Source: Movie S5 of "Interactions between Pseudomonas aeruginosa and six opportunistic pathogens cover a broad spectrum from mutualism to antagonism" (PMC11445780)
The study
The authors grow P. aeruginosa alone or mixed with one of six other pathogens on agarose pads, follow single cells as they become microcolonies, and measure colony area, shape, growth direction and layering.

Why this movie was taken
It is the representative co-culture of P. aeruginosa PAO1 with Klebsiella pneumoniae (DSM30104), mixed 1:1 from exponential-phase cultures and placed at low density on a pad of nutrient-reduced tryptic soy broth (70%) with 1.3% agarose, at 37°C. P. aeruginosa carries a constitutively expressed, chromosomal GFP (green); K. pneumoniae is untagged and seen only in phase contrast (grey). The single panel overlays both channels, widefield, 60× oil phase objective. One image every 5 min; the printed clock runs from 00:00:00 to 09:55:00 (h:min:s). Scale bar 10 µm. Frames are drift-corrected, so the image can shift within the black border.

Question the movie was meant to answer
How do the colonies of each species grow, and what shapes do they take, when the two share a surface?

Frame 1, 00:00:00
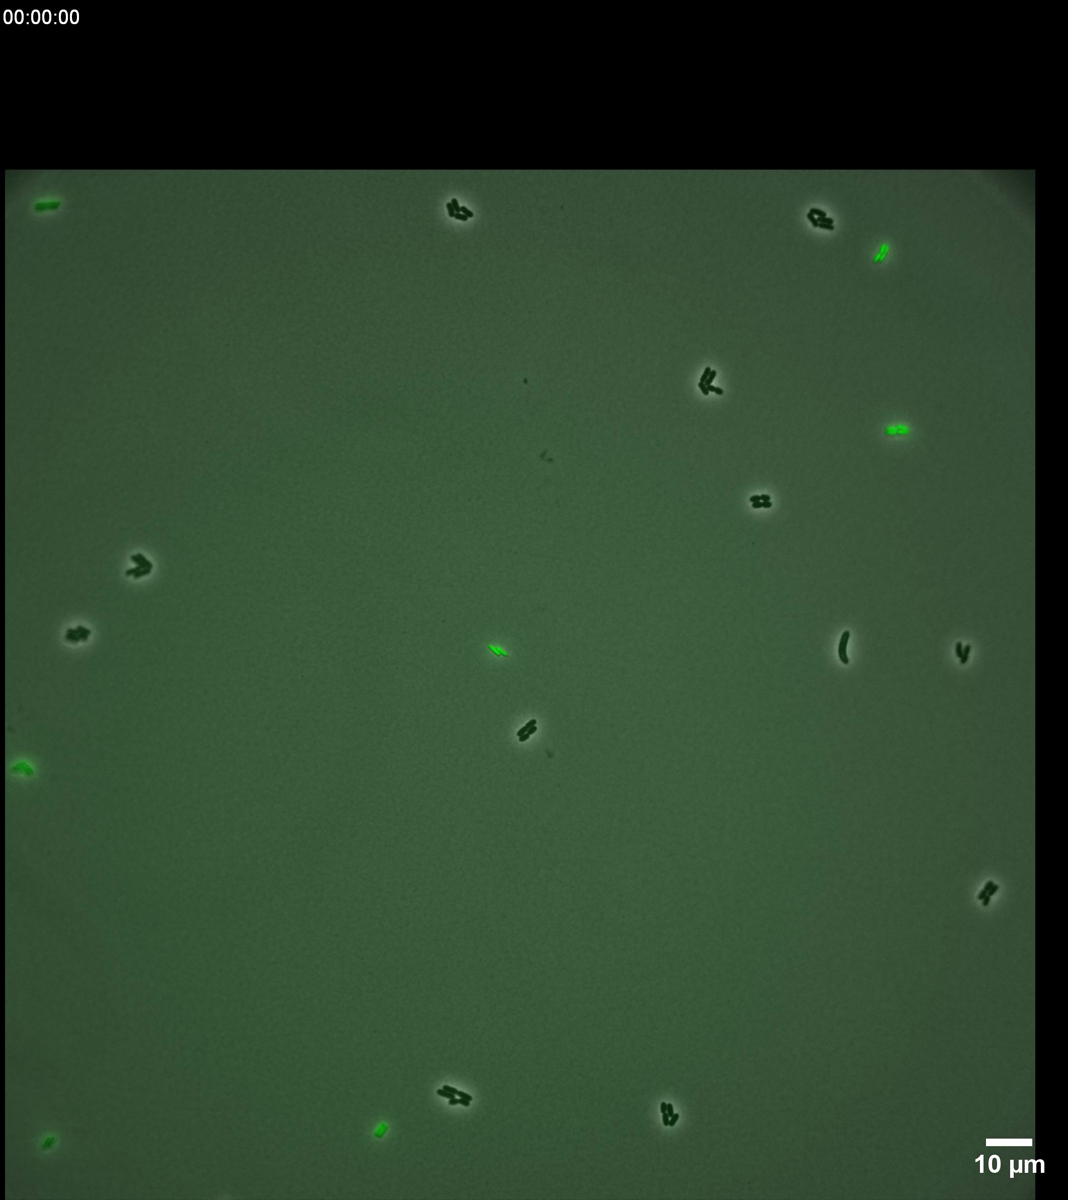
Two rod-shaped, Gram-negative opportunists share a thin agarose surface, each growing by elongating and splitting in two. Constitutive GFP marks *P. aeruginosa*, while untagged *K. pneumoniae* shows as dark rods in phase contrast. From other work, *P. aeruginosa* can crawl over surfaces with type IV pili and secretes siderophores, phenazines and other diffusible compounds. *K. pneumoniae* lacks flagella, usually makes a thick polysaccharide capsule, and spreads mainly because dividing cells push each other outward. Colony shape should therefore reflect division rate, cell-to-cell adhesion, friction with the pad and any active motility, until compression forces cells into a second layer. The experiment asks how these traits play out when the two species compete for nutrients and eventually space.

For now the founders are isolated. About seven *P. aeruginosa* sites, mostly one or two side-by-side cells, lie among about twelve *K. pneumoniae* sites, mostly two to five touching cells. Those clusters probably descend from single cells that divided after plating, which would give *Klebsiella* a small head start, though clumped deposition could look the same. One long, curved *Klebsiella* cell has apparently grown without dividing. The nearest neighbours of opposite species sit roughly 15 µm apart, so any interaction now must be through diffusing molecules, not contact.

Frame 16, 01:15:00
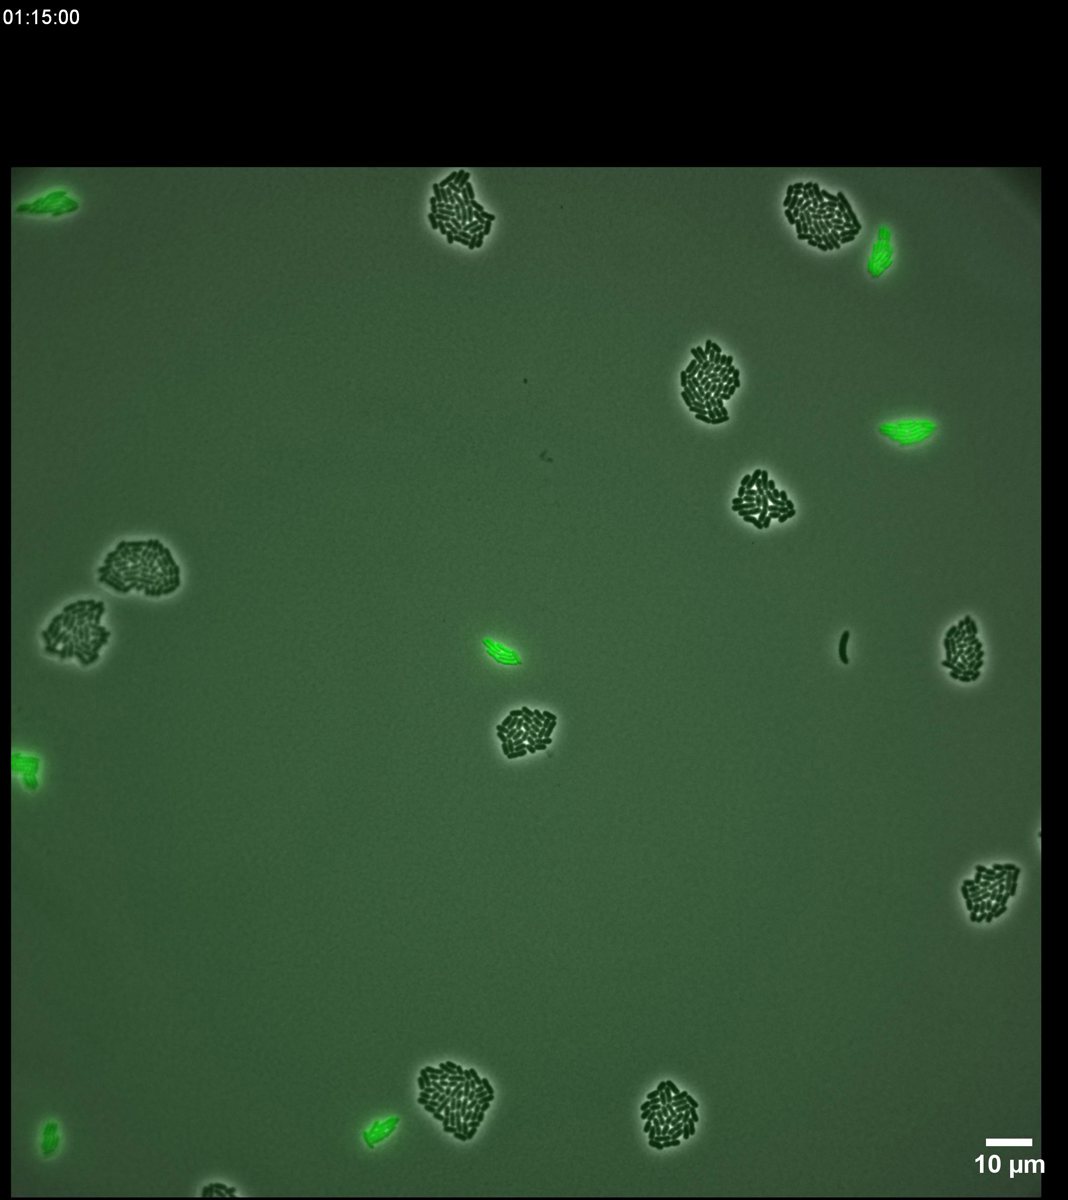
*K. pneumoniae* is winning the early race by dividing faster. Its clusters have expanded roughly eight- to elevenfold in area, to several dozen cells each, implying a doubling time of about 22–25 min. The *P. aeruginosa* groups have grown four- to fivefold, closer to one doubling every 32–37 min. That gap makes a short post-plating head start for *Klebsiella* more plausible.

The species also pack differently. *Klebsiella*'s short, stout rods form rounded rafts of differently oriented patches with small gaps, as expected when growth pressure buckles and rotates short chains. Most *P. aeruginosa* groups are spindles of slender, parallel cells, probably because daughters slide alongside each other and stay attached laterally. Both remain single-layered, and no cell has visibly crawled away.

The curved cell has neither lengthened nor divided, so it is probably arrested or dead, not actively filamenting. Near one *P. aeruginosa* group, a *Klebsiella* colony now lies only a few micrometres away, with no obvious inhibition of either.

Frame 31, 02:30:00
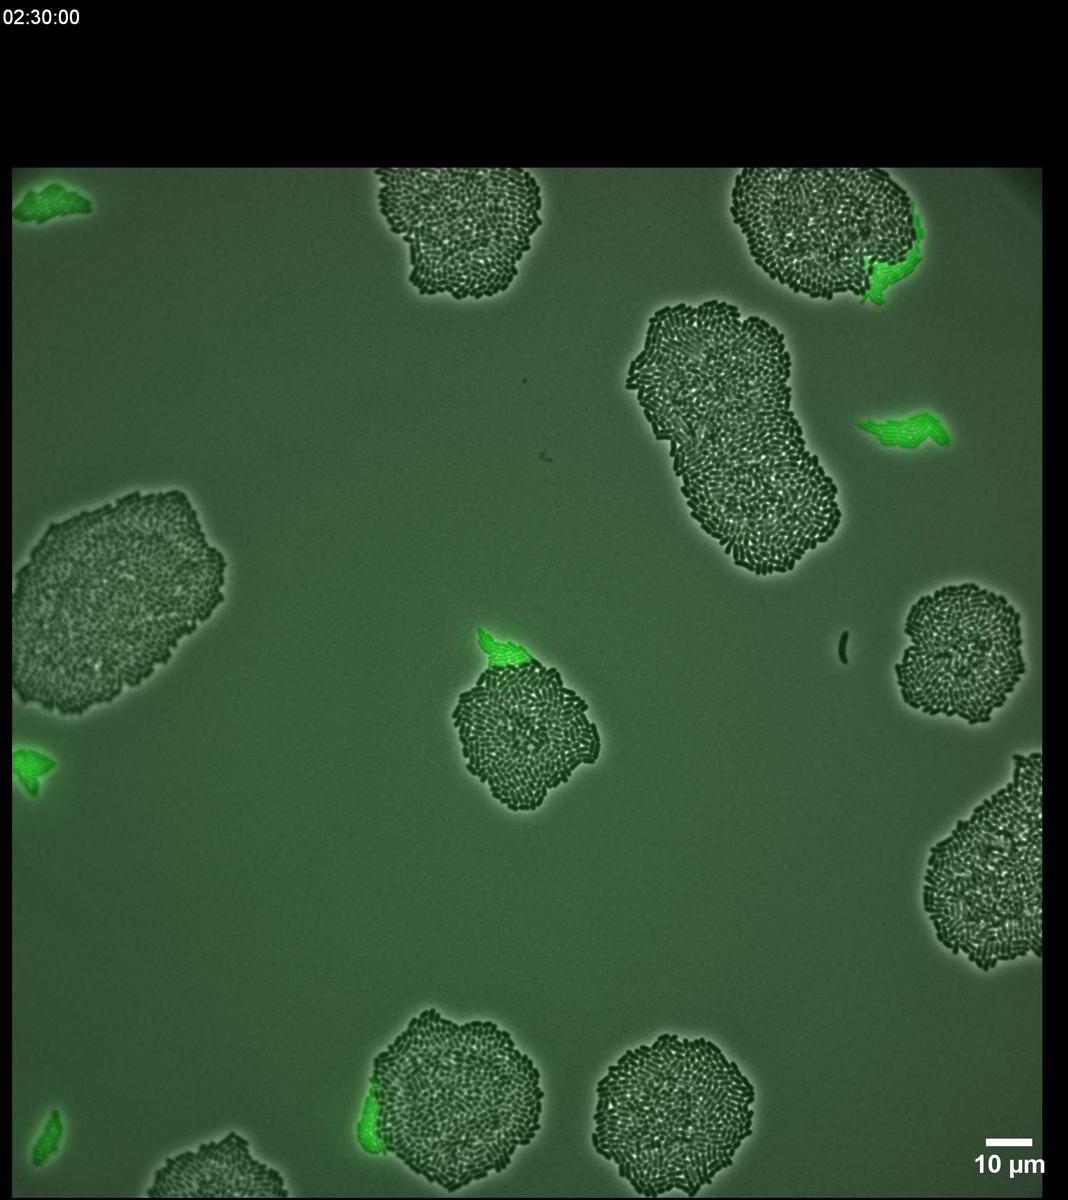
*P. aeruginosa* stops growing abruptly, at about 01:45, while *K. pneumoniae* is still doubling every 25 min or so. An untouched spindle that had doubled every 35 min adds only about a tenth more area between 01:45 and 02:30. GFP, which had brightened until about 01:35, drops by roughly a quarter by 01:50 in touched and untouched groups alike. A stop shared across the field points to something diffusing through the pad, perhaps falling oxygen, another depleted nutrient or a *Klebsiella* product, and not to contact or crowding.

*Klebsiella* begins to stack. At about 02:00–02:15 the first dark, overlapping rods appear near the centres of its larger colonies, and by 02:30 they form a patch in each, while the rim stays flat. Growth pressure probably forces central cells out of the plane. Area then expands more slowly, doubling in about 30 min, at least partly because stacked cells no longer add area; in *E. coli*, a second layer likewise starts near the centre and lowers the area growth rate (PMC4208374).

From about 01:30 to 02:05, *Klebsiella* edges meet three *P. aeruginosa* groups and press them into strips or an arc. At the upper colony, *Klebsiella* rods start to surround a small *P. aeruginosa* tongue. Where *Klebsiella* meets *Klebsiella*, colonies fuse. The untouched spindle kinked while still growing, probably by buckling.

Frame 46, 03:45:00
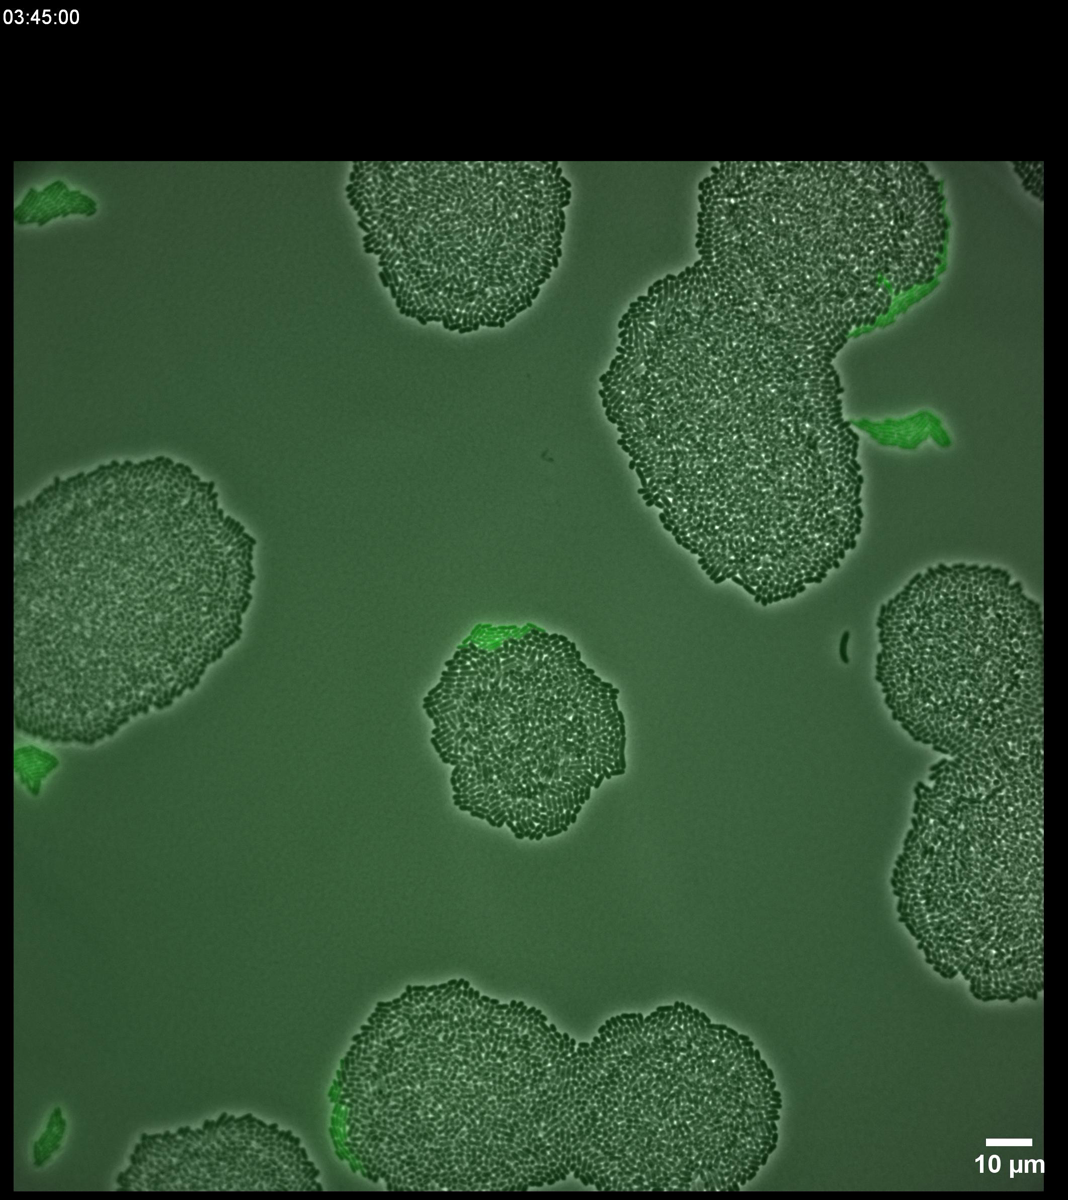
*K. pneumoniae* growth now slows sharply, while *P. aeruginosa* remains arrested. *Klebsiella* colonies expand about 1.8- to 2-fold in area in 75 min, mostly before 03:20, and by 03:45 the central colony needs about four hours to double. Its stacked region spreads from the centre until short, overlapping or tilted cells fill most of the interior, with flat, distinct rods only near the rim. Area therefore underestimates *Klebsiella* biomass. Layering cannot explain the whole slowdown, though, because the rim also nearly stops although open pad lies ahead of it.

Untouched *P. aeruginosa* enlarges by less than a tenth, and its GFP falls by nearly half. Oxygen shortage would fit both: *P. aeruginosa* is mainly a respirer that needs oxygen or nitrate, *Klebsiella* can ferment, and GFP's chromophore needs oxygen to mature (PMC10623331). Bleaching, lower synthesis or acidification could also dim it.

*Klebsiella*'s expansion fuses three more neighbouring pairs from about 02:55 to 03:10. It also flattens the central *P. aeruginosa* group into a cap, stretches the upper one along the colony edge with a short tongue wedged inside, and just reaches the kinked spindle, which keeps its shape.

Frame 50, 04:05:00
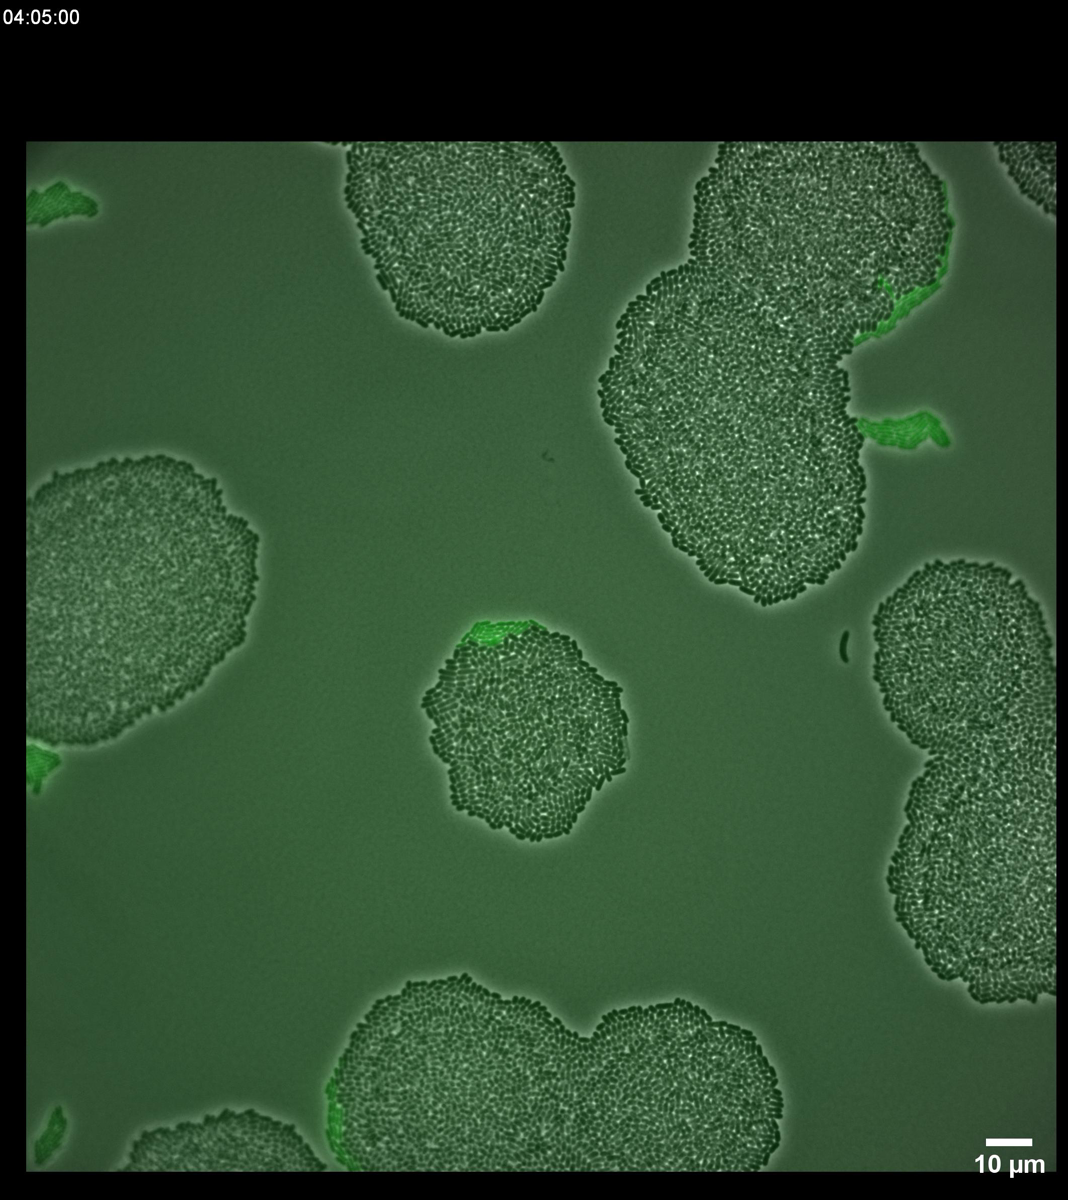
*P. aeruginosa* remains arrested, and *K. pneumoniae* continues at a creep. The central *Klebsiella* colony gains about 4–5% in area over 20 min, a doubling time near five hours compared with about 25 min in its fast phase. The same protruding cells and notches persist along most margins, so little elongation remains to push neighbours past one another. The interior keeps its crowded texture of short, overlapping cells.

The residual growth still displaces *P. aeruginosa* at the large colony's bay. *Klebsiella* advances about 1 µm into the base of the kinked spindle, and the end of the pressed strip above it moves about 2 µm closer to that group. Untouched *P. aeruginosa* groups show no measurable expansion, and the cap keeps its shape.

The stall persists even beside open pad, supporting a shared shortage or inhibitor over lack of room, though it cannot tell these apart. *P. aeruginosa* retains GFP and intact outlines, which fits arrest better than widespread lysis. No cells visibly crawl away, so neither species is yet using the free surface.

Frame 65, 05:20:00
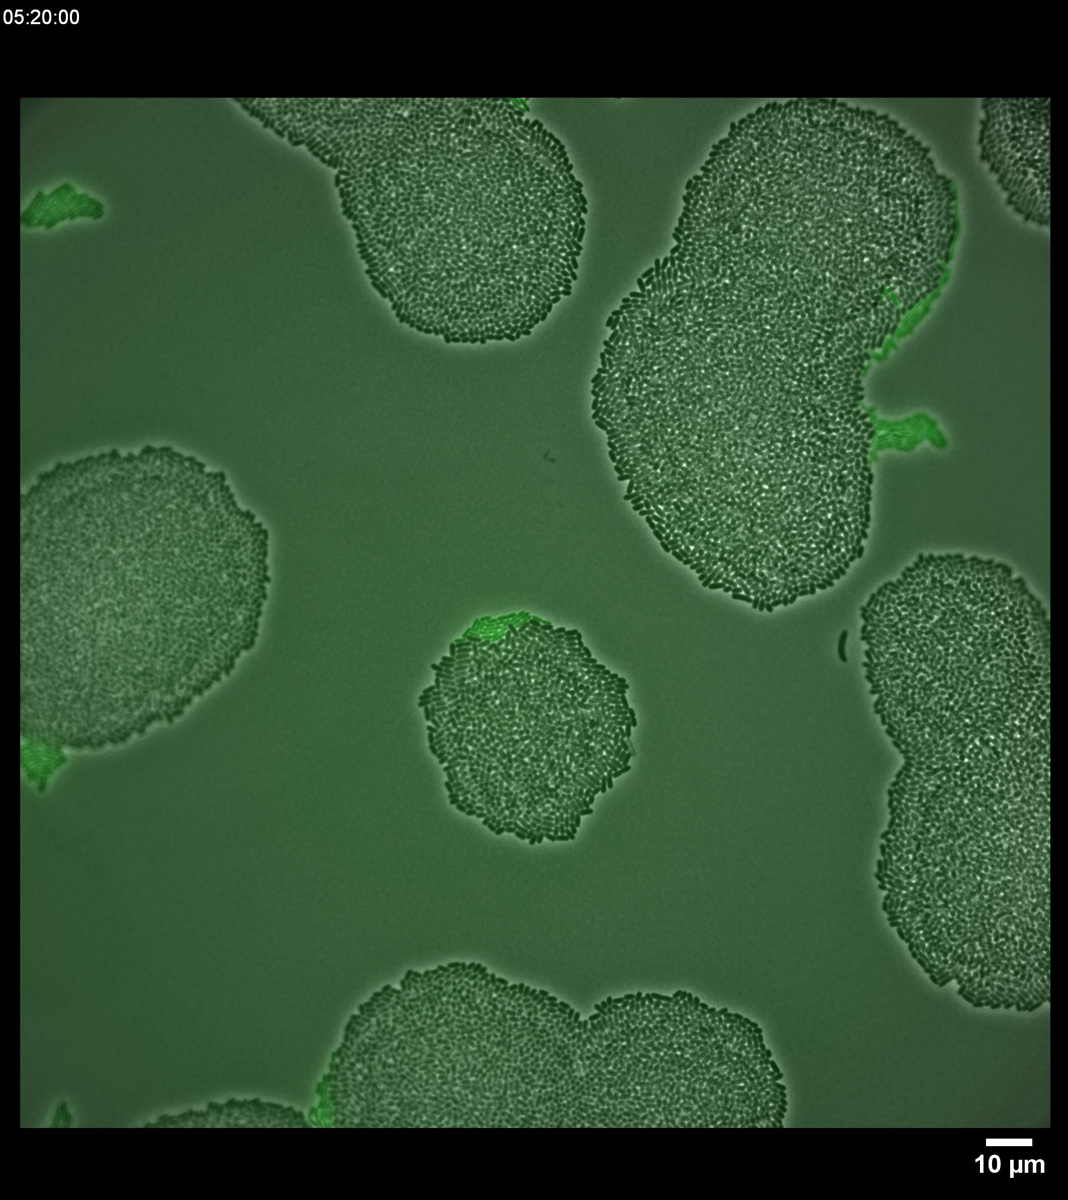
*K. pneumoniae* keeps growing very slowly, while untouched *P. aeruginosa* remains arrested. The central *Klebsiella* colony gains about 5% in width, or 10–12% in area, over 75 min, a doubling time near eight to nine hours. The free *P. aeruginosa* groups show no clear enlargement. The second fused mass now seen above the upper colony entered through field drift, not growth or movement.

That residual growth still does mechanical work. *Klebsiella* advances into the kinked *P. aeruginosa* spindle, shortening its exposed part by nearly 4 µm and leaving a broader base, while the free tip stays put. Probably the pushed rods splay along the front, though some could be overridden. *Klebsiella* also partly fills the bay beside this spindle, carrying the *P. aeruginosa* strip to within about 6 µm of it. The tongue wedged inside the upper colony is cut off from that strip by *Klebsiella* rods, leaving a few *P. aeruginosa* cells enclosed. Near the lower edge, two colonies now pinch another *P. aeruginosa* strip between them.

*P. aeruginosa* GFP dims only a little further, compatible with low synthesis, oxygen limitation or bleaching.

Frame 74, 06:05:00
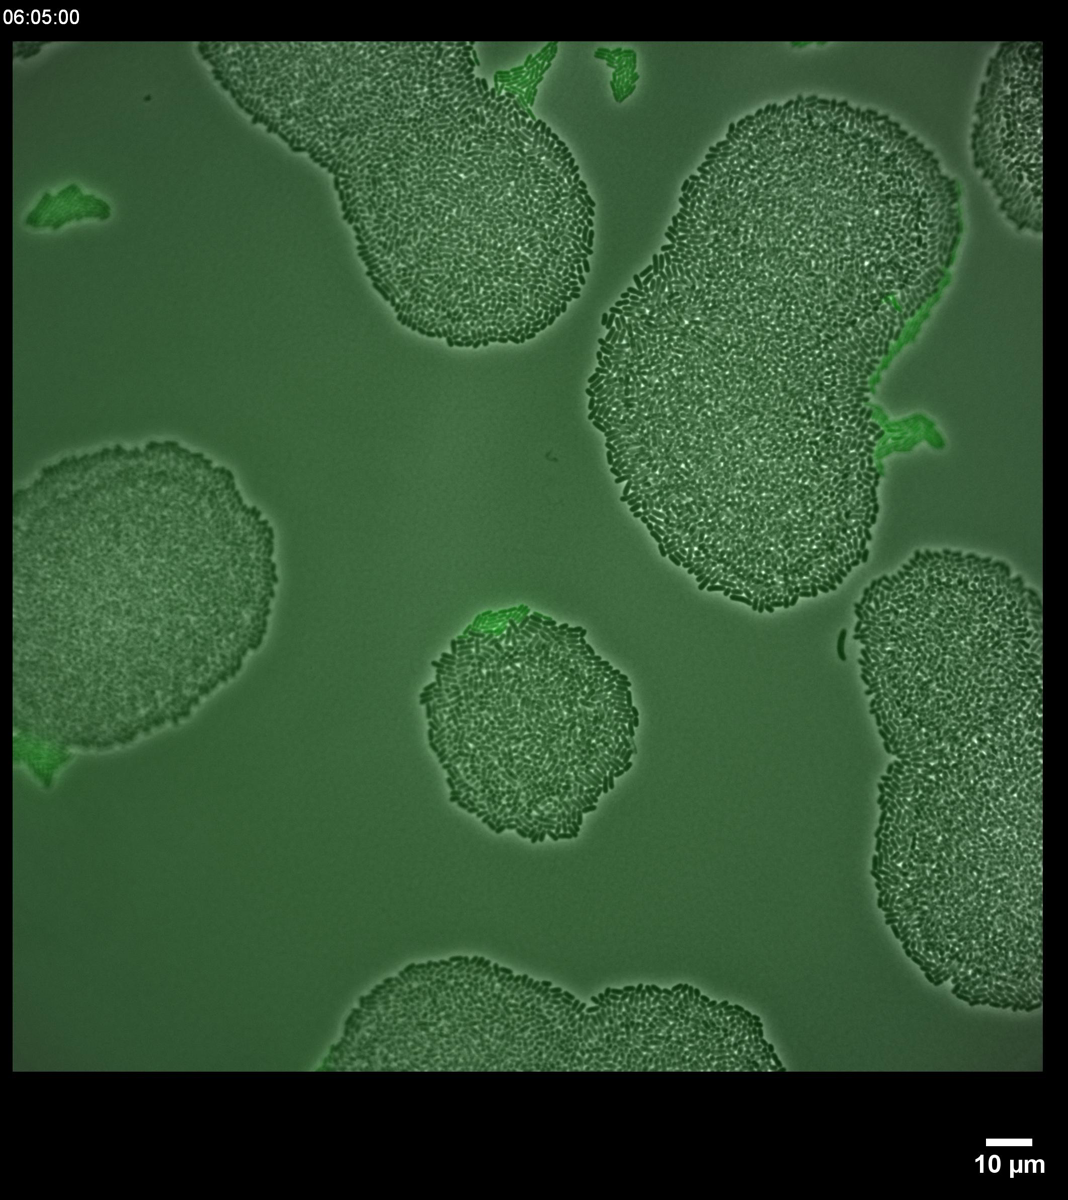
Growth in *K. pneumoniae* remains very slow and is uneven. The isolated central colony widens only 1–2%, while the large fused colony gains about 4–5% across its concave side and still has enough pressure to fill its bay. The field contracts by roughly 1%, possibly through pad or focus change, so smaller shifts carry no biological meaning.

Within the bay, the advancing *Klebsiella* front thins the *P. aeruginosa* strip and draws it out, so its gap to the kinked group shrinks from about 6 to 2 µm. That group's exposed part shortens by another 2 µm or so, while its base spreads along the front and its tip stays nearly still. *Klebsiella* rods now press into the middle of the base, which favours splaying over burial. The few *P. aeruginosa* cells enclosed in the large colony remain visible; their GFP fades by about as much as that of the exposed spindle, so loss of these cells need not be invoked.

Free *P. aeruginosa* does not enlarge, so its remodelling is probably passive. The patches newly seen above came into view through drift.

